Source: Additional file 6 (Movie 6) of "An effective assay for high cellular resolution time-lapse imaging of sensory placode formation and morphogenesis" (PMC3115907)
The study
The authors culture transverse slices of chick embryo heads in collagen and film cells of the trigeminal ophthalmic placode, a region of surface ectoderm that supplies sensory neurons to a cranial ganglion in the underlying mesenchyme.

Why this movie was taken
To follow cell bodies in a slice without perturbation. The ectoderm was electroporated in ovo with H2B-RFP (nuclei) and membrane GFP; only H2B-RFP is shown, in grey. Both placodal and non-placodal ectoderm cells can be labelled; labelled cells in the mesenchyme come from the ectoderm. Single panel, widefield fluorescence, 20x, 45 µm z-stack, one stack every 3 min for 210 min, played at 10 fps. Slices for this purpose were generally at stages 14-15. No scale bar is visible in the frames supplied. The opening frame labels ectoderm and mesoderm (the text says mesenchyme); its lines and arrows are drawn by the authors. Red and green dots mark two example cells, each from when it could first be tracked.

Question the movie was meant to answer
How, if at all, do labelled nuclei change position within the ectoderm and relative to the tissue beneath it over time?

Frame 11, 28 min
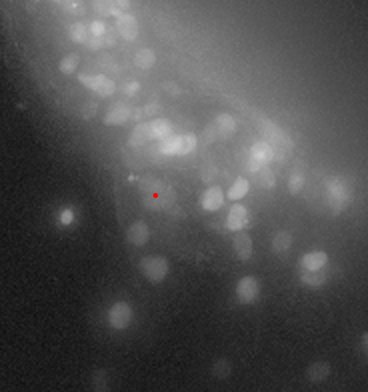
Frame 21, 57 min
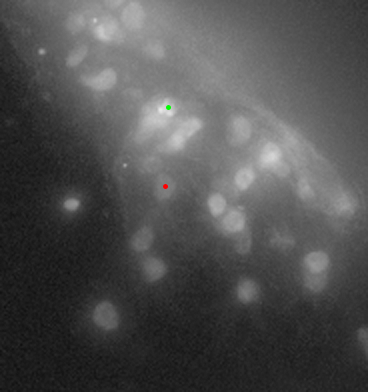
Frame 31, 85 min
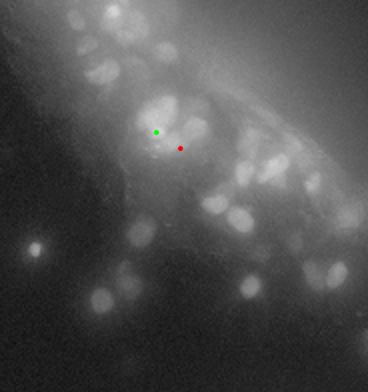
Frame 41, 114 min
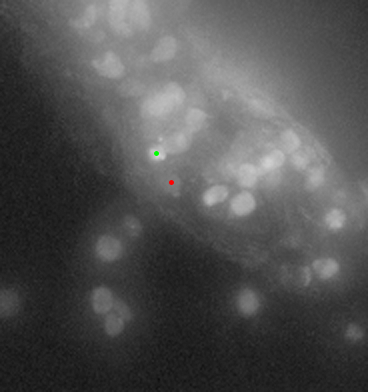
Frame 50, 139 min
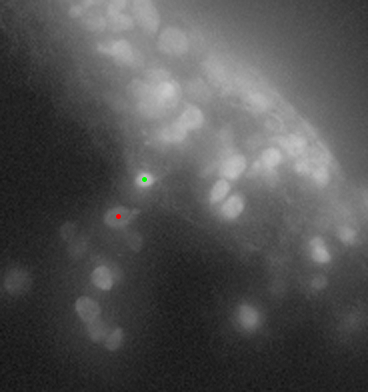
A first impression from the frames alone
Cells on both sides of the basal boundary retreat apically in the same period, and the deeper ones reverse first. Seen: from about 57 to 77 min the untagged nucleus at the boundary climbs about one diameter, and a mesenchymal nucleus well beyond the boundary moves roughly two thirds of a diameter back toward the ectoderm. The first tagged nucleus climbs over the same period. The two deeper nuclei stop or reverse near 71-82 min, while the tagged one continues up until about 85 min. An isolated mesenchymal nucleus farther along barely moves, and a compact one on the other side moves away, so whole-slice drift is a poor explanation. Inference: the cells may be mechanically linked, by adhesion, trailing processes or shared matrix, so that a pull or release passes along the file. Interkinetic migration alone cannot explain the mesenchymal cell's return.

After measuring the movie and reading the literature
A nucleus backs up; its cell may not
In one chick head slice, the nucleus of a cell that had already left the skin layer moved back toward it as two nuclei nearer the skin also climbed, but in that one event the membrane signal around it stayed put, so the nucleus may have slid inside its cell rather than being pulled back along a chain.

The first reader saw nuclei on both sides of the placode's basal boundary climb together and proposed that the cells are mechanically linked. The climbs are real; the linked retreat is not supported. The tests that would settle it, 3D membrane segmentation, cutting a contact and a second slice, cannot be run on these files.

All three named nuclei climb. The mesenchymal one returns 18.7 px, about 0.8 nuclear diameter, over frames 22-28; the boundary one climbs about 0.9 diameter over frames 21-26; the red-dotted one climbs until frame 31. The two deeper nuclei stop first, though together, and the deepest plateaus rather than reverses.

Several measurements speak against a linked file. The isolated nucleus said to be still moves 7.4 px the same way, and the deep nucleus correlates with it (r 0.77) better than with the boundary nucleus (r 0.63). Subtracting it leaves about 0.6 diameter. The nuclei between boundary and deep positions go basally, as does a deeper one. The deep nucleus also climbed at frames 13-16 while the other two stayed put, so the joint climb is 1 of its 2 climbs.

Movies 7 and 8 are the same slice with membrane GFP, which allows a partial test of whether the cell itself was pulled back. In this event the nucleus moves 18.6 px while the GFP around it moves 0.3 px; before a follower's process arrives, 10.6 against 0.8 px the other way. The same boxes on the nuclear channel recover the full nuclear movement. The simplest reading is a nucleus sliding inside a nearly stationary cell.

That reading has limits. In the earlier climb GFP followed by 6.5 of 15.5 px, much of it matched by the isolated nucleus. Nucleus and GFP steps correlate positively over frames 9-25 (r 0.63), and the GFP ratio above and below the nucleus hardly changes. A stationary overlapping cell in the projection could mimic a static soma. Linkage keeps some support: onset runs from tagged to boundary to deep nucleus, and GFP shows an arch joining the deep and middle cells at frames 18-20. No force was measured; any cause is inference.

The source caption acknowledges that the red cell wanders. Figures 2 and 3 do not report the mesenchymal return. Intermittent nuclear movement within the membrane is known in migrating cortical neurons (PMC2440755). What remains is one probable backward instance, in one placodal cell, in one slice, with no independent repeat.

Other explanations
1. Mechanical linkage down the file (about 17%). FOR: onset order R, B, D, with D lagging B by about 1-2 frames; GFP shows an arch between D and the middle cell at frames 18-20; the paper reports abundant contacts. AGAINST: M, between them, moves oppositely; GFP around D is not displaced in this event; D climbed alone at frames 13-16; D correlates more with the isolated I. The circular-shift P of 0.03 for D-B is the smallest that test allows, reflects one event, and is equal for D-I.

2. Tissue drift or slice deformation alone (about 13%). FOR: I and the ectoderm edge move apically in the same window; it matches about a quarter to a third of D's movement (6.1 of 18.6 px) and most of the GFP movement in the earlier climb. AGAINST: D moves 2.5-3 times as far as I; P1 is flat, and C, M and the deeper nucleus move otherwise.

3. D and M drawing together (about 8% as sole cause). FOR: D-M distance 68 to 27 px over frames 21-33; M's process swings round and meets D at about frames 26-28. AGAINST: D starts at frame 23, before visible contact, and also moves left, away from M.

4. Movement in z or misidentification (about 7%). D stays separate and of steady size and contrast to frame 33; R's late path is hidden under bright nuclei and rests on the authors' dot; the z-stack is not available.

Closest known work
Nearest in kind: PMC2440755 (opened by keyword search; no passage on backward movement returned, abstract read): in migrating cortical neurons the nucleus moves intermittently within the confines of the plasma membrane. Same kind of event; differs in cell type, and is described as steps of migration. What is left as new: one probable backward instance in one just-ingressed placodal cell.
PMC3115907 (opened, source): same cells; red cell's wandering, strings and contacts; no return of the mesenchymal nucleus.
PMC7490296 (opened, passages): review of nucleokinesis and of forces from neighbouring cells; supports both my reading and the linkage rival as possible; not placodal.
PMC7642122 (opened, passages): rearward movement is of centrosome and cilium, not nucleus.
PMC10651105 (opened, passages): zebrafish otic neuroblasts filmed through delamination, with shape changes and guidance by pioneer neurons; passages read describe no coordinated retreat.

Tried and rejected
Registration of Movie 7 with a wide template gave no match and a wide search returned nothing; narrowing gave r 0.92-0.94, refined to half scale. M's splitting outline was considered as division; no metaphase figure was seen and it already looks double at frame 7, so it is treated as overlapping nuclei. Tracks of B after frame 31, M after 33, the deeper nucleus after 31 and C after about 33 by the peak tracker were not used as evidence. Strip half-maximum edges of GFP are noisy at frames 9-16 and were replaced by 27 boxes with a positive control. My first statement that D's soma is static in both climbs, and that GFP moves from above to below the nucleus, failed a check and is withdrawn. Micrometre scale not used.

